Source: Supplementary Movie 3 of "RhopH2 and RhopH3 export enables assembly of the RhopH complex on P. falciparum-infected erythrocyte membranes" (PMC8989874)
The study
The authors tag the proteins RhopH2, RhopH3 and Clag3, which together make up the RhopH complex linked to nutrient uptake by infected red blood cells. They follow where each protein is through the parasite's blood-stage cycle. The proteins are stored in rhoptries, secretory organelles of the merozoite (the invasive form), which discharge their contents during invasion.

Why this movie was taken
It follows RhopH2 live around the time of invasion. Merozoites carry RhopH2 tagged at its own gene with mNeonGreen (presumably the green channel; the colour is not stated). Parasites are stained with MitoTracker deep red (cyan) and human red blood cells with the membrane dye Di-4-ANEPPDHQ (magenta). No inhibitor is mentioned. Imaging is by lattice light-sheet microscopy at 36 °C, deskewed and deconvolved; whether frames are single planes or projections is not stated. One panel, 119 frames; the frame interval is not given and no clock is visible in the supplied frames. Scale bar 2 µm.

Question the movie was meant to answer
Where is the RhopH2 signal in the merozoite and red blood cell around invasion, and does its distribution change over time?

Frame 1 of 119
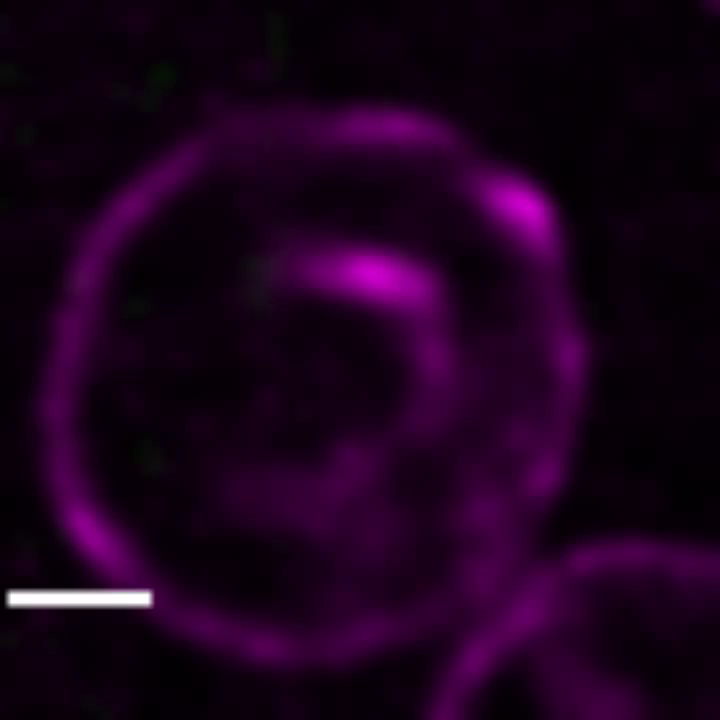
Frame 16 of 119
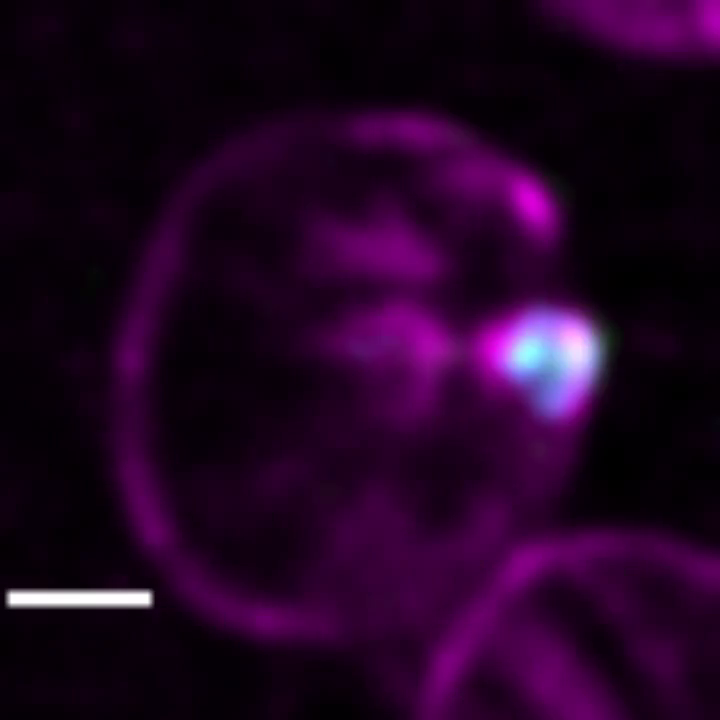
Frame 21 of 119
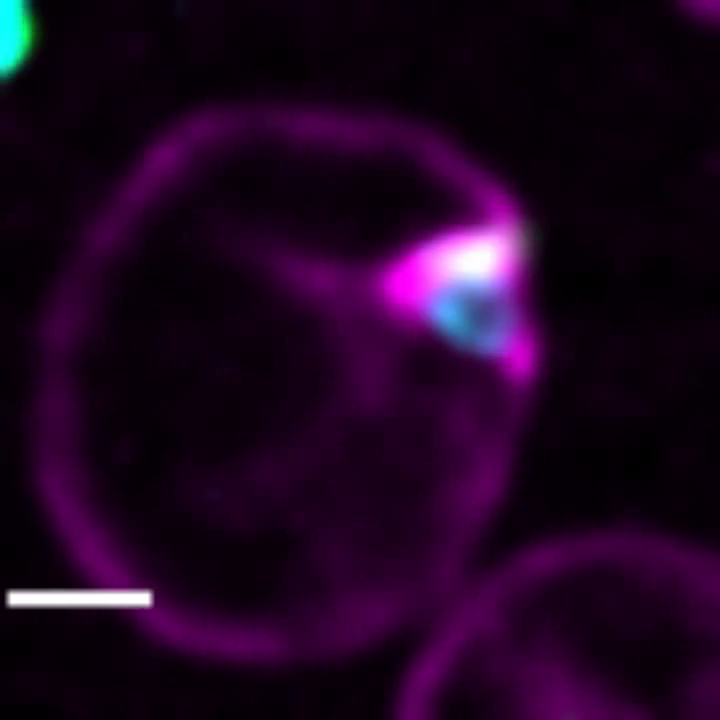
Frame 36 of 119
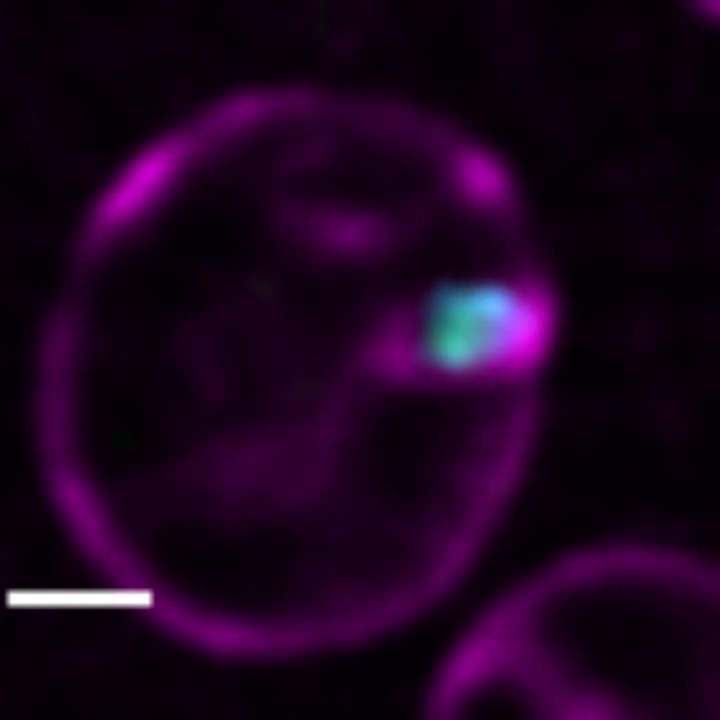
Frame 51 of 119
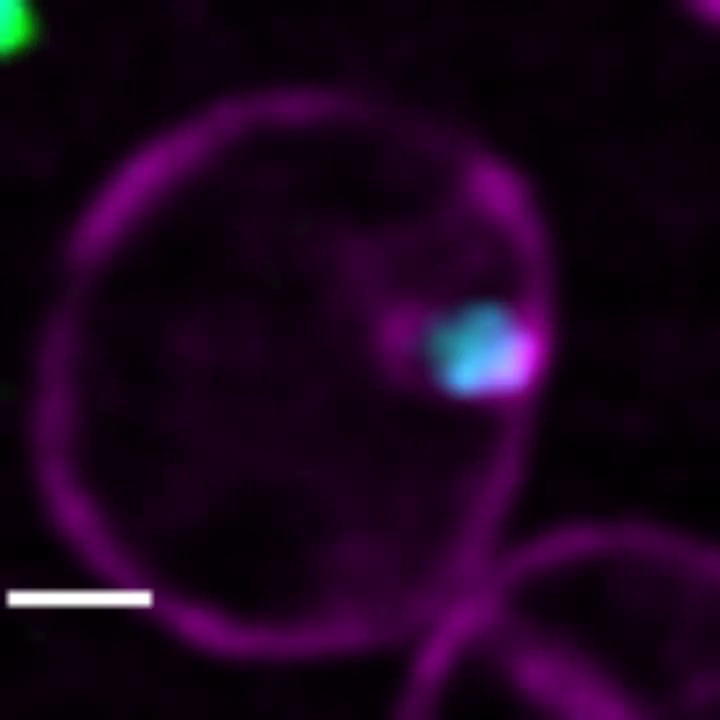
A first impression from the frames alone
RhopH2 changes from a concentrated pole to a dim, diffuse patch as the vacuole membrane closes around the parasite. Seen: RhopH2 is intense and polar to about frame 12, patchy during the Di-4-ANEPPDHQ horseshoe (14-16), and dim inside the membrane ring afterwards. It never recovers its earlier level, while outside parasites stay intensely labelled. Known: rhoptries discharge at invasion. Inference: discharge and dilution fit best. Caution: MitoTracker also looks dimmer just after entry (frame 24 against frame 4), so depth, section position or absorption by haemoglobin may contribute to the fall. The later bright MitoTracker spot (95-119), seen without RhopH2 recovery, argues against a purely optical loss.

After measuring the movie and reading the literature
Parasite empties its RhopH2 store while entering cell
In the one invasion filmed, the bright store of the protein RhopH2 at the malaria parasite's front end fades within about 20 seconds to a weak signal inside the red blood cell, as the source paper already reports.

Not testable here: the raw volume, a non-secreted green marker and blocked merozoites in the live assay are missing. The movie shows one RhopH2 invasion, so all that follows is 1 of 1.

A merozoite stores RhopH2 in rhoptries at its front end and should discharge them as it enters. The first reader saw a bright pole become a dim patch and proposed discharge with dilution. The fall is real, the reading is well supported, and both are in the source paper.

MitoTracker adds to the green channel and must be removed, with clipped pixels treated as bounds. RhopH2 then falls from 731-809 thousand grey levels at frames 9-12 to 201-259 at frames 18-24, and stays below the early range in 94 of 96 later frames; the other two are clipped beyond decision. Across all settings tried the fall is 2.4-6.3 fold. Median MitoTracker in the same mask is 580 before and 578 after. Fig. 2a's clock, matched to frames 7, 14, 23 and 119, gives about 2.8 s per frame, so the loss falls within roughly 17 s.

Some measurements limit this. MitoTracker does drop below its early minimum in 7 of 96 later frames, including frame 24 as the reader noticed. RhopH2 may rise partly late on, in pixels that are mostly saturated; under the least favourable setting the early-to-late fall is 1.5 fold. Just after entry the remainder is a dim lobe, not an even haze. The patchy look at frames 14-16 is partly clipping.

The sister protein RhopH3 behaves alike in the one invasion of Movie 4: the leading spot falls from 246 to 50 in three frames and to 12-43 afterwards, with steady MitoTracker.

Defocus should dim MitoTracker too. Absorption by haemoglobin is stronger for green and could add a share. Bleaching would not act within six frames. The cause itself is untested in the movie. It rests on the paper's fixed cells, where RhopH2 surrounds the parasite in controls, spreads on the host membrane with R1 peptide and stays in the merozoite with anti-basigin.

The paper's legend says the apical spot "became diffused upon successful invasion as the parasitophorous vacuole formed", Fig. 2a shows this cell, and Fig. 6 draws the release. RON3 was shown doing the same by the same method (PMC8206130). Only the normalised size of the fall is added, so I score it low.

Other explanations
1. Focus, section position or haemoglobin absorption as the main cause: about 7%. For: MitoTracker dips in 7 of 96 later frames, and haemoglobin absorbs green more than far-red (established knowledge), so some optical share is possible. Against: median MitoTracker does not fall; 94 of 96 post-entry frames stay below the early range; Fig. 2a shows a change of shape.
2. Photobleaching: about 3%. Against: loss within at most six frames, and outside parasites bright later. Their light exposure is unknown.
3. Display or colour-mixing artefact: cannot give the whole fall, which survives every setting tried. It does make frames 14-16, 21, 69 and the late bright spot unreliable.
4. mNeonGreen pH change on release: not tested. Leaving an acidic store would more naturally brighten it (inference).
5. Some protein shed outside the host: not excluded. In Movie 4 a green spot stays outside at the entry site at frames 13-16; it may belong to a neighbouring merozoite.

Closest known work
PMC8989874 (opened; source): same movie, same change, same reading. New here: only the bounded, MitoTracker-normalised size of the fall.
PMC8206130 (opened, passages): nearest other paper. RON3-mNeonGreen under lattice light-sheet is released onto the invaginating membrane and joins the vacuole membrane; R1 peptide shifts release to the host surface. Different rhoptry bulb protein.
PMC5365315 (opened, passages): RhopH3 mutants; release of the complex during invasion is discussed; no live RhopH2 release in the passages read.
PMC7840181 (abstract only, not opened): RhopH complex transferred to the new host, then crosses the vacuole membrane.

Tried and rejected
Raw green was rejected as a RhopH2 measure: it falls only from 1336 to 790 and later returns to 1164 because MitoTracker adds to it. Subtraction without clipping bounds gave a false peak at frame 21. My first range of 3-4 fold was widened to 2.4-6.3 after varying settings, and the 14 s timing to frames 12-18. The first Movie 4 box included a neighbouring outside spot at frames 10 and 13-16; smaller boxes replaced it. The reader's argument from the late bright spot (95-119) was weakened: it is saturated in blue, and a partial RhopH2 rise there is not excluded.

